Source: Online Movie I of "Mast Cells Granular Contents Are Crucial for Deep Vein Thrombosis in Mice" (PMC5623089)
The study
The authors partially ligate (stenosis) the inferior vena cava of anaesthetised mice to slow blood flow without stripping the endothelium, and test whether mast cells play a part in venous thrombosis by comparing wild-type mice with mast cell-deficient Kit W-sh mice.

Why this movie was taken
It belongs to a pair of intravital microscopy recordings, one per genotype, of the inferior vena cava about 6 h after stenosis. Only mice without a thrombus at that time were used. This one is probably the wild-type mouse; the other genotype is not excluded. Single greyscale panel; the bright signal is fluorescent platelets (the label is not named in the main text). Frame interval and scale are not given, and no clock or scale bar is visible in the frames supplied.

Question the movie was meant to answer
How do platelets behave at the wall of the vein after flow has been restricted, and does this differ between mice with and without mast cells?

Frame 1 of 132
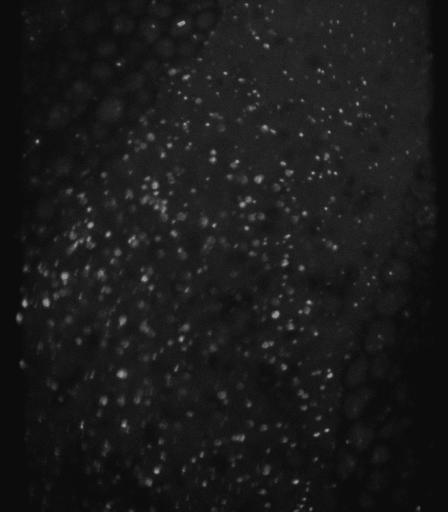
The inferior vena cava, narrowed about six hours earlier, crosses the field between pale, rounded cells that are probably perivascular fat, and its lumen and wall carry many fluorescent platelets. In a healthy vein, fast flow and a quiet endothelium, which releases nitric oxide and prostacyclin, keep platelets from settling. Stenosis slows the blood without stripping that lining. In other work on this model, the stressed endothelium then releases von Willebrand factor and P-selectin from Weibel-Palade bodies; the first tethers platelets through GPIbα, the second recruits leukocytes, and together they start a fibrin-rich clot. Mast cells in the surrounding tissue could promote this release through histamine, which is why mice with and without them are compared.

At this moment the vein carries scattered platelets but no consolidated thrombus: the signals are separate points and small groups, with no continuous mass. Some are small and crisp, as expected of single platelets; the broader, softer ones could be small aggregates, platelets riding on leukocytes, or simply platelets out of focus. A few short rows of points suggest platelets lined up on the wall, perhaps along von Willebrand factor strings, which are not labelled here. One frame cannot separate held platelets from passing ones; persistence in place will.

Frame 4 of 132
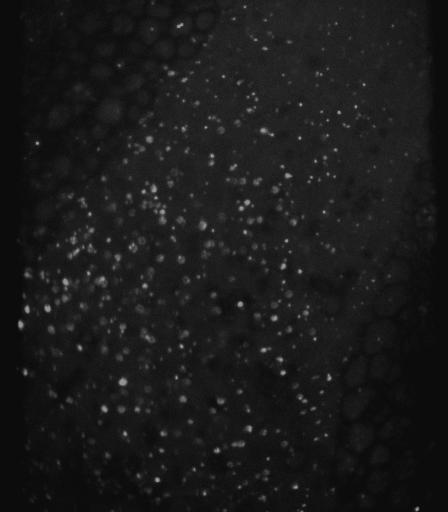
The labelled platelets and larger bodies drift together along the narrowed vein while the tissue beside them stays put. On the denser side they advance nearly one cell width over this interval, and those higher in the vein less than half as far, all in the same direction. The same points, pairs and clusters recur with their spacing kept. The flanking fat-like cells and the dark patches do not travel with them. Very slow, orderly blood would carry cells like this; adhesion to a wall that is itself sliding is the other possibility, and the wall is not labelled. Nothing here shows that the cells are held.

Several broader signals resolve as rounded bodies, some ring-like or made of clustered points, and look too large for single platelets. They are probably leukocytes carrying platelets or taking up label, as P-selectin–PSGL-1 binding would allow, though defocus can also make rings. One bright body emerges over the mid-vein dark patch and brightens as it moves on with its neighbours, more like a cell coming into focus than one being captured there. No aggregate clearly grows.

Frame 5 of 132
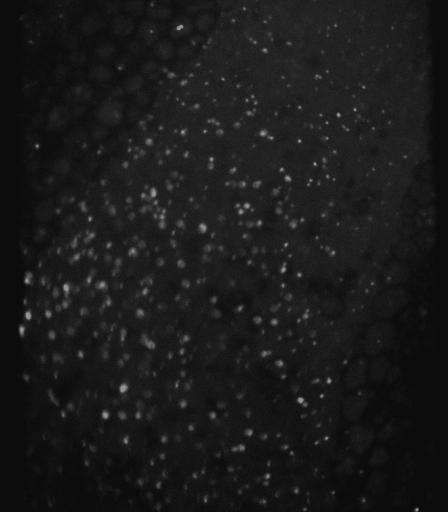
The cells keep drifting the same way, and a little faster: in one frame those on the denser side move more than half a cell width and those higher in the vein about half as far, with their order kept. The neighbouring fat-like cells shift only slightly. Many cells on the denser side look smeared along their path, as expected when cells move while the image is taken, so elongation is not evidence of a changed shape.

The bright body over the mid-vein dark patch dims as it moves on, and a body beside another dark patch lower down shrinks to a small point, although near neighbours remain bright. Because the patches stay still while the cells move past them, these changes fit cells leaving the focal plane or passing beneath something opaque in the tissue. Release from a weak GPIbα or P-selectin bond remains possible, but the movie does not show that either body had been held. Elsewhere one body near the opposite margin brightens, perhaps by focus. No aggregate clearly grows.

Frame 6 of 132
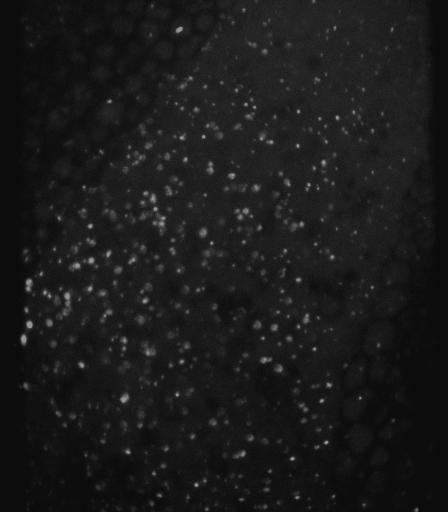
The coherent drift peaks for the moment. In a single frame the cells on the denser side advance by more than one cell width and those higher in the vein by about half of one, all in the same direction and order, while the fat-like cells barely move. Cells move fastest on the denser side and progressively slower toward the opposite margin, as in slow flow that is unevenly distributed across a vessel. Stretch of a wall carrying attached cells could mimic one such step, but would need to reverse.

Several smeared signals now separate into points, pairs and a short row, so their length came from motion. The row is probably platelets or platelet-bearing leukocytes travelling side by side.

A few bodies fade, including a bright one low on the dense side and one near the opposite margin, probably the one that had just brightened. Change of focus explains that brightening better than accretion. No aggregate enlarges.

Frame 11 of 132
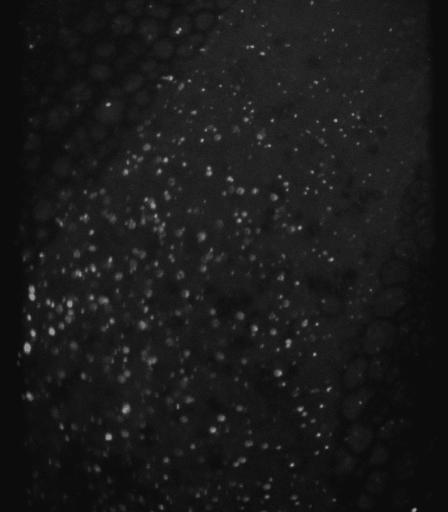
The drift stalls and then resumes. For about three frames the labelled cells hardly move anywhere in the vein, with at most a faint backward slip; then those on the denser side blur and advance about one cell width, pairs and short rows intact, while cells higher in the vein go less than half as far. The fat-like cells end almost where they began. A column of nearly stagnant blood moved in pulses would behave this way. Breathing, the heartbeat or gut movement could supply the pulses, though none is recorded. While the cells are stalled, none rolls away from its neighbours.

A pair of bodies below the mid-vein dark patch disappears while its near neighbour stays bright. At the patch's lower edge, a faint ring persists through the stall and a bright body then appears beside it. Cells passing through the focal plane, or out from beneath overlying tissue, explain both better than a burst of arrivals. No group visibly enlarges.

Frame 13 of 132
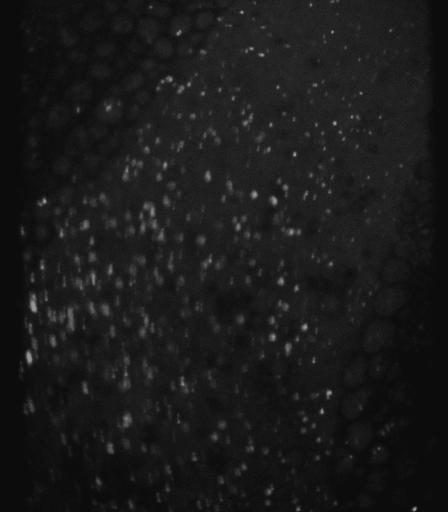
The labelled cells advance again, by more than one cell width on the denser side and about half of one higher in the vein, with their order preserved and the fat-like cells almost unmoved. They smear first obliquely, then along the vein. Successive pushes in slightly different directions, as breathing or gut movement might give, suit this better than a steady stream. Since frame 1 the displacement has accumulated in one direction to about five cell widths on the denser side, which is hard to attribute to a wall that stretches and recoils.

Bodies below the mid-vein dark patch dim, and one that had stayed bright since the opening frames fades almost to nothing, while neighbouring cells persist. Many other signals soften at the same time, so loss of focus during the push is the simplest cause; detachment is not shown. One bright body appears at the vein's near edge and two rounded bodies higher up brighten. No cluster visibly enlarges.

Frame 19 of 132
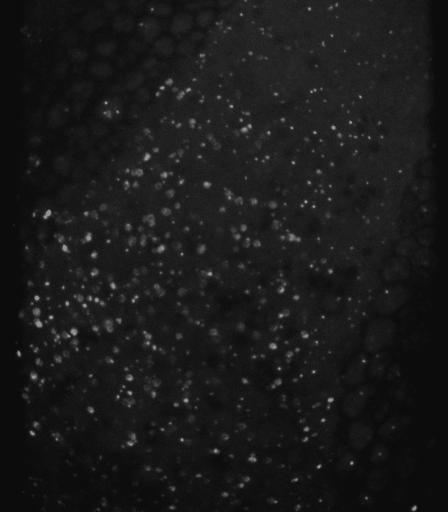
Labelled cells in the narrowed vein now move back and forth with a net gain forward. On the denser side they slip back about half a cell width, advance one, slip back again, and then jump about two cell widths in a single frame, ending more than two farther along; cells higher in the vein gain about one. Order is preserved. The flanking tissue wavers slightly and moves the opposite way during the jump, so the cells are not simply riding it. Near-stagnant blood rocked by pressure pulses would give this motion. A soft gel or loosely coupled wall cannot be excluded.

The cells look sharp at the end of the jump, and smears resolve into small crisp points, probably single platelets, among broader, sometimes ring-like bodies that could be platelet-bearing leukocytes. Their better visibility need not mean recruitment, because motion blur had hidden them. The two bodies that had brightened mid-vein are dim but present, probably a focus change. The points remain separate, without consolidation into a thrombus.

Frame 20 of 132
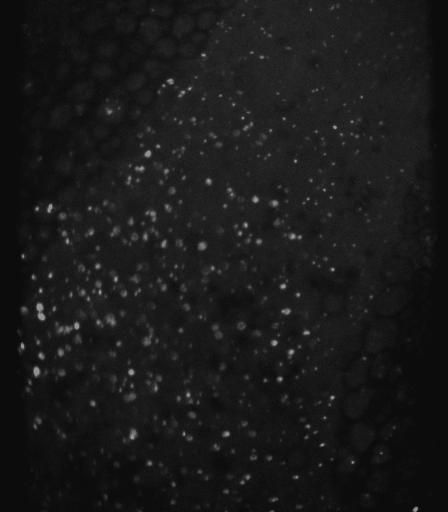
The labelled cells recoil. After the jump just before, those on the denser side move backward by nearly one cell width in one frame, those mid-vein by about half and those higher in the vein by much less, with order kept. The fat-like cells shift slightly forward instead. Flow reversing briefly after a forward surge, as in blood with almost no net drive behind a narrowing, would do this; elastic return of a displaced layer would look similar.

Several rounded bodies, including a touching pair at the vein's edge and a few mid-vein, brighten together, while many small crisp points dim or disappear. Platelets are unlikely to load onto scattered cells all at once, so the plane of focus has probably shifted within the vein. The larger bodies and the single platelets may therefore lie at slightly different depths, although their positions relative to the endothelium cannot be told. Neither recruitment nor thrombus growth is evident.

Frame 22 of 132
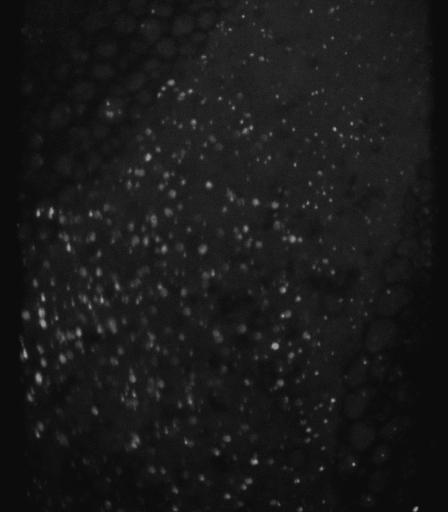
The forward drift resumes and makes good the recoil. Cells on the denser side smear first obliquely, then more nearly along the vein, and end almost one cell width farther on, with the touching pair and the short row at the vein's edge intact. Cells higher in the vein move about half as far, and the fat-like cells show no net shift. A backward step followed by a matching forward one shows a to-and-fro movement superimposed on the slower advance.

The touching pair and several rounded bodies that had brightened dim again, supporting a depth shift rather than platelet loading. One mid-vein body brightens as nearby ones soften; it was already present, so this is not an arrival. Small points stay crisp toward the opposite margin, where motion is least, so blur and focus may partly explain the two apparent populations. No cluster visibly enlarges.

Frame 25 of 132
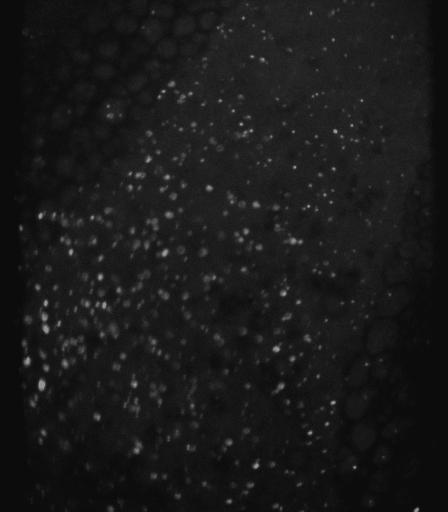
The cells drift forward more gently: on the denser side they move a little, pause, then move again, covering less than one cell width in total. Cells mid-vein move less, and the fat-like cells scarcely at all. With motion slower, most long smears shorten into rounded bodies and points in unchanged order, so the cells had not overtaken one another beneath the blur. That orderliness suits slow laminar movement, or a layer moving as one; it does not require adhesion.

In the lower part of the denser side, a bright body has fine, beaded lines beside it. A few frames earlier, with motion almost frozen, the same place held a compact group of small points, so the lines are probably those platelets drawn out by motion rather than strings on von Willebrand factor. One body there stays brighter while others dim, which fits uneven focus as well as platelet gain. No cluster visibly enlarges.

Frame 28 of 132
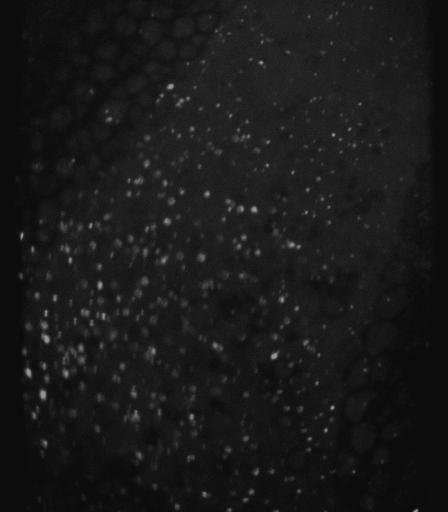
The cells rock back slightly, return, and are then pushed forward along the vein. Those on the denser side end more than one cell width farther on, those mid-vein somewhat less and those higher in the vein about half as far, while the fat-like cells move only a little. The forward step again exceeds the backward one, so the displacement keeps accumulating. Many points look doubled along their path at the end, which is probably motion, not new pairing.

The beaded lines beside the bright body stay visible while movement is small and lose clarity when the push resumes. Several neighbouring platelets moving together would explain them, and nothing here shows what holds the group.

The short row at the vein's edge fades as fat-like outlines emerge there, while a mid-vein pair and a body at the upper margin brighten. A change of focus explains this better than detachment or platelet gain. No cluster clearly enlarges.

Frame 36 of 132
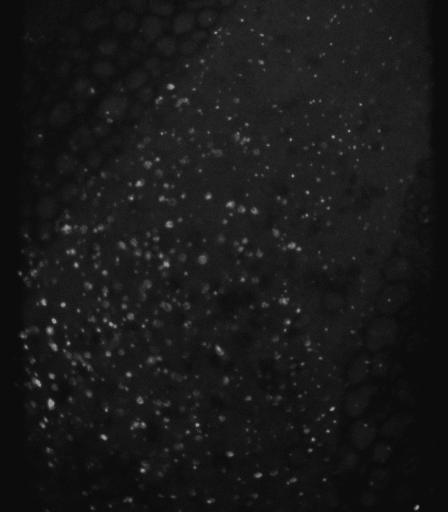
The cells move forward and back before a clear net advance. On the denser side they go forward about half a cell width, waver, drift back over several frames almost to where they began, then step one cell width forward, order largely kept. Cells mid-vein gain less than half a cell width. The flanking fat-like cells settle about half a cell width backward over the same frames, so the vein's contents and its surroundings end up displaced in opposite directions. That weakens the idea that the labelled cells are fixed to the wall and carried with the tissue.

As motion slows, many doubled or elongated signals resolve into single points and ring-like bodies, confirming that the doubling was motion. The fine beaded lines beside the lower bright body give way to a compact group of points, consistent with neighbouring platelets smeared together.

One bright body lower mid-vein lasts most of the interval, then vanishes while neighbours remain, most simply by leaving focus. No cluster clearly enlarges.

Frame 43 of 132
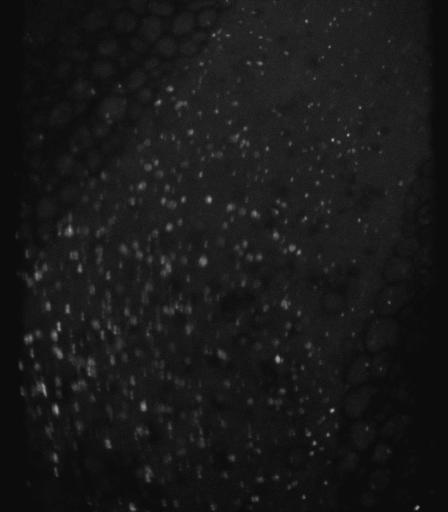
The cells again pause, slip back and then advance. On the denser side, single points and ring-like bodies hold nearly still, drift backward by more than half a cell width, then smear obliquely and along the vein and end somewhat under one cell width ahead of their starting places, with order kept. Cells mid-vein and near the opposite margin also gain, by less, while the fat-like cells show almost no net movement. Such to-and-fro has recurred, but at irregular intervals, so no rhythm can be assigned to breathing from these frames alone.

One body lower mid-vein brightens, dims and brightens again beside a dark patch, where earlier bodies also came and went. It changes brightness while staying with its neighbours, which fits focus better than repeated capture and release. A small curved cluster on the denser side persists without visibly gaining members. Thrombus growth is not detected.

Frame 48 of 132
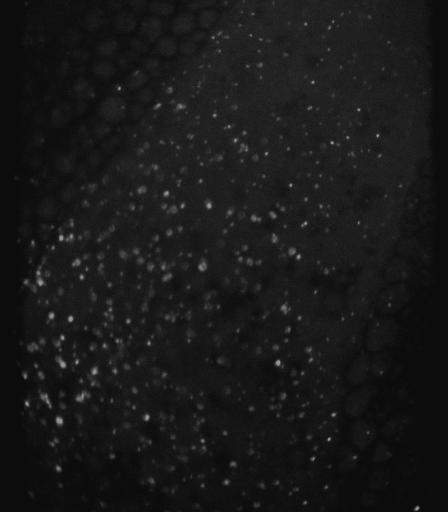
The cells keep advancing in steps, with one slight backward slip, and those on the denser side end more than one cell width farther along. Mid-vein cells move rather more than half as far, and the fat-like cells hardly move. Smears shorten into points and ring-like bodies in the same order as motion eases.

With less blur, one large mid-vein body looks lobed, as if several points ring a dimmer centre. That suits a leukocyte carrying platelets or taking up label, though a small platelet aggregate is possible. Low on the denser side, oblique lines persist while neighbouring cells look round. They lie close to the local direction of drift; platelets in a row or an elongated cell could form them.

The bright body beside the lower mid-vein dark patch stays visible this time, but it is moving: it advances about half a cell width with its neighbours. Persistence in view is therefore not arrest. No cluster visibly enlarges.

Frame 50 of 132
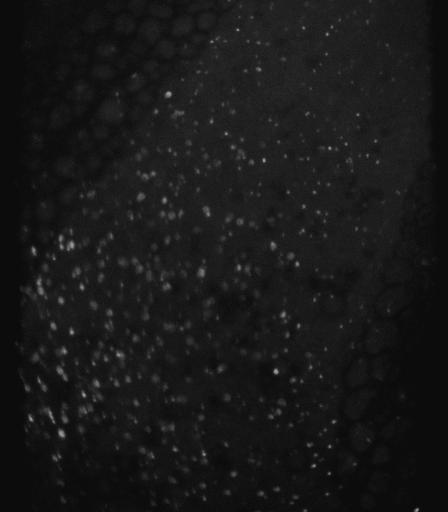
A strong forward surge carries the labelled cells about one and a half cell widths along the vein on the denser side, after a slow start in which they stay round. Cells mid-vein and higher move roughly half as far or a little more, with order kept, and the fat-like cells follow by less than half a cell width. The surrounding tissue is displaced in the same direction this time, so part of the movement is shared, but most of it is not.

The low oblique lines kept a beaded look while nearby cells were round, which supports a real row or elongated cell; their lengthening now matches their neighbours' streaks and is probably motion.

The bright body beside the lower mid-vein dark patch travels on with its neighbours by about one cell width, past the stationary patch. Another bright body, lower toward the dense side, fades, while one already present at the upper vein edge brightens. Focus change could explain both. No cluster visibly enlarges.

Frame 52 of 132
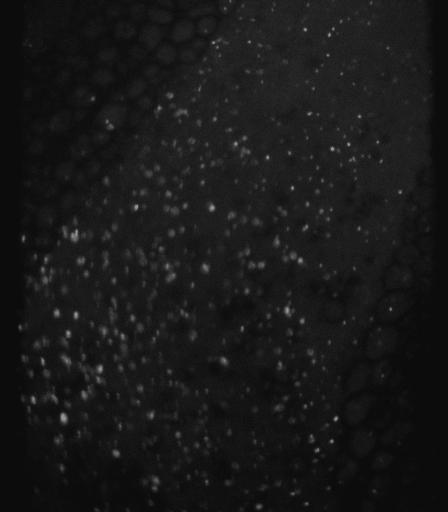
The flow of labelled cells reverses. Over two frames those on the denser side go backward by about two cell widths, undoing the surge just before, while mid-vein cells retreat by less than one and those higher up only slightly. Meanwhile the fat-like cells and dark patches shift forward by about half a cell width. Cells fixed to a wall coupled to this tissue would be expected to follow it; these move the opposite way, which favours blood pushed upstream for a moment as the surrounding tissue is displaced, perhaps by a breath or gut movement. Order survives the reversal despite oblique, then lengthwise smearing.

The body beside the lower mid-vein dark patch dims but can still be found, close to where the backward shift should place it, so a change of depth explains its weak signal better than release. The low oblique lines look more compact. The upper-edge body that had brightened dims again, arguing against platelet gain. No cluster visibly enlarges.

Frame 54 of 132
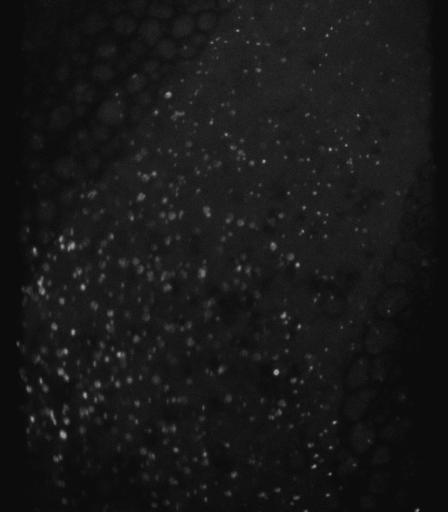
The reversal is itself undone. The cells on the denser side move forward again by about two cell widths and those mid-vein by about one, returning almost to where they stood before the backflow, as the fat-like cells shift back to their earlier position. Smears shorten into rounded shapes in the same order. A surge back and a matching surge forward, with the tissue moving in antiphase, looks like one disturbance displacing a nearly stagnant column of blood and letting it return; an elastic layer would also return.

Beside the lower mid-vein dark patch, the dimmed body brightens once more as a sharp cell, reached continuously from its weak signal. It is probably the same platelet-bearing leukocyte back in focus, not a second capture.

The low oblique line is distinct again while neighbours look round, so a real row or elongated cell remains possible. The upper-edge body brightens too, suggesting recurring focus change. No cluster visibly enlarges.

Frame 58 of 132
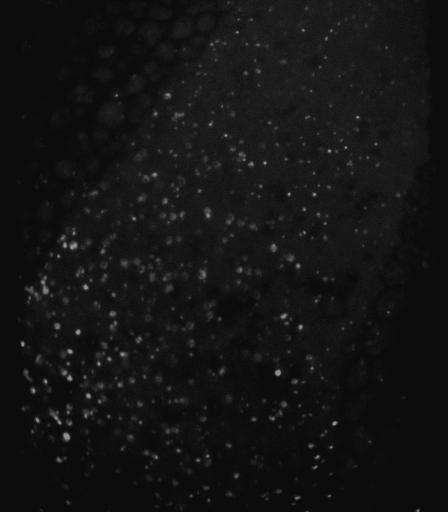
Net drift almost ceases for several frames. On the denser side the cells rock forward and back by less than half a cell width and finish where they started, in unchanged order; mid-vein cells gain very little. A lull is what intermittently driven, near-stagnant blood should show between pushes. It does not establish adhesion, because the same cells had been moving freely back and forth just before. It does show that no cell rolls past its neighbours while the rest stand still.

The bright body beside the lower mid-vein dark patch stays in focus throughout. The low oblique row also persists and looks beaded while nearby cells are round, strengthening the case for platelets in a row or an elongated cell.

The fat-like cells appear to fade in the last frame, but only because the whole image is displayed darker there; the tissue has not receded. Small points sharpen slightly with the lack of motion. No cluster visibly enlarges.

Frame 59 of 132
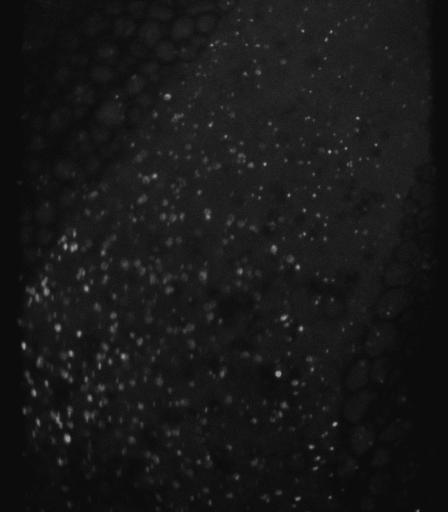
The labelled cells leave the lull with a small forward step. On the denser side they move about a quarter of a cell width and many stretch along their path, with order unchanged; mid-vein cells move slightly less and keep their shape. The fat-like cells do not move.

Their outlines look clear again because the image has returned to its usual display brightness, so their apparent fading and recovery carries no information about depth or recruitment. Small crisp points soften slightly as motion returns.

The bright body beside the lower mid-vein dark patch moves along with its neighbours and stays in focus. The low oblique row now looks more like a branched group of short streaks, which slightly favours several neighbouring platelets or cells over one elongated cell, although motion limits this reading. No cluster visibly enlarges.

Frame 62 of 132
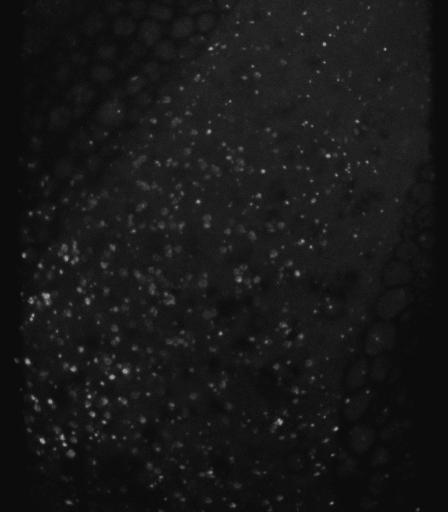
The forward movement gathers pace and carries the labelled cells on the denser side nearly two cell widths along the vein, smeared obliquely and then sharp and round at the end. Mid-vein cells move about one cell width, cells higher up rather less, and the fat-like cells hardly at all. The cells now lie well beyond where they were before the earlier reversal, so the to-and-fro has not cancelled the net advance.

Beside the lower mid-vein dark patch, the bright body dims over successive frames while still drifting with its neighbours, until it can no longer be told from background. Gradual fading of a moving cell suits loss of focus better than abrupt release from the wall.

Many small points sharpen as the smearing clears, so less blur is enough to explain their return. The low oblique group separates into distinct points, favouring neighbouring platelets or cells over one elongated cell. One denser-side body brightens next to another, through focus or platelet gain. No cluster visibly enlarges.

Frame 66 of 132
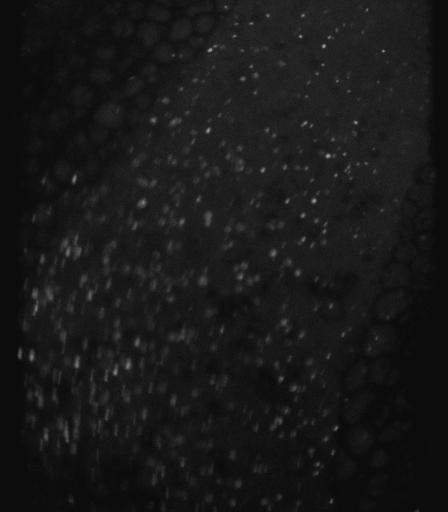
The labelled cells recoil after the surge. On the denser side they first move backward by most of a cell width, regain about half of that, nearly rest, and then slip back again, ending a little behind where they began with order kept. Mid-vein cells go back less, and those higher in the vein show almost no net change, while the fat-like cells shift slightly forward. Backward slip after a forward surge has now recurred several times, strengthening the picture of nearly stagnant blood rocked by intermittent pressure. A soft, elastic layer remains an alternative.

Several rounded mid-vein bodies brighten as many small points fade, and this continues through the near-rest, so blur alone does not explain it and a depth shift probably contributes. The denser-side body that had brightened beside its neighbour dims again, arguing against platelet gain.

At the vein's near edge, two separate points are drawn into a line, probably closely spaced platelets joined by motion. A bright body appears there at the end, perhaps newly in focus. No cluster visibly enlarges.

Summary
Stenosis slows blood in the inferior vena cava. In other work, the stressed but intact lining then releases von Willebrand factor and P-selectin, which hold platelets and leukocytes. The recording is 66 frames long: frames 67–132 replay frames 1–66. Without a frame interval, speeds cannot be given in seconds.

From frame 1 the vein carries scattered labelled platelets and larger, sometimes ring-like bodies, probably platelet-bearing leukocytes. They move together along the vein in irregular steps, with stalls (frames 7–9, 54–58), recoils (20, 39–40, 63) and one strong reversal (51–52) that is then undone (53–54). During that reversal the surrounding tissue moves the opposite way.

The net movement is forward everywhere. Of 91 signals followed from frame 1 to frame 66, all advance, by about 3 to 17 large-cell widths (median about 8), with most movement on the denser side. The fat-like cells and dark patches stay within about half a cell width or so of their average positions. Near-stagnant blood rocked by pressure pulses explains this best; a creeping gel or sliding wall is less likely. No cluster visibly grows, and bright signal declines rather than builds up.

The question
The movie answers partly. Labelled platelets and larger bodies are numerous six hours after stenosis but remain separate, with no continuous thrombus. Firm adhesion to the wall is not shown: none of the cells followed throughout stays put, and an average over time reveals no persistent bright cell that stays fixed in the vein. The same check does find more than a dozen points that stay fixed in the paper's companion movie. There, most cells stream past without the marked back-and-forth seen here, commonly 5–7 or more image units per frame against about 1–2 net here, and a few move slowly enough to be rolling. The two movies therefore differ in flow and in visible attachment. Neither genotype is confirmed, frame interval and scale may differ, and each is one field in one animal, so the movies alone cannot show whether mast cells matter.

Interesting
1. Cells advance with order kept, reverse and advance again, past nearly fixed fat-like cells. Blood behind the stenosis may be almost static and moved by breathing or gut motion, but no regular rhythm was found. I am confident of the drift and reversals, not of their driver. Labelled endothelium, inert beads and a respiration trace would separate blood flow, gel and wall movement.

2. Larger, ring-like or lobed bodies (frames 4, 48, 54) lie mainly mid-vein and on the denser side, while crisp points dominate toward the opposite margin. Platelet-bearing leukocytes may gather where flow differs, or focus and blur may sort the two. I have moderate confidence in the pattern, low in the identity. Ly6G and CD41 co-labelling with depth stacks would test it.

3. Bodies repeatedly brighten and fade beside fixed dark patches (frames 2–6, 11–13, 43–62). One followed from frame 43 to 61 fades and recovers while drifting with its neighbours, so focus or shadowing is likelier than capture and release. Imaging in depth with endothelial and von Willebrand factor labels would settle it.

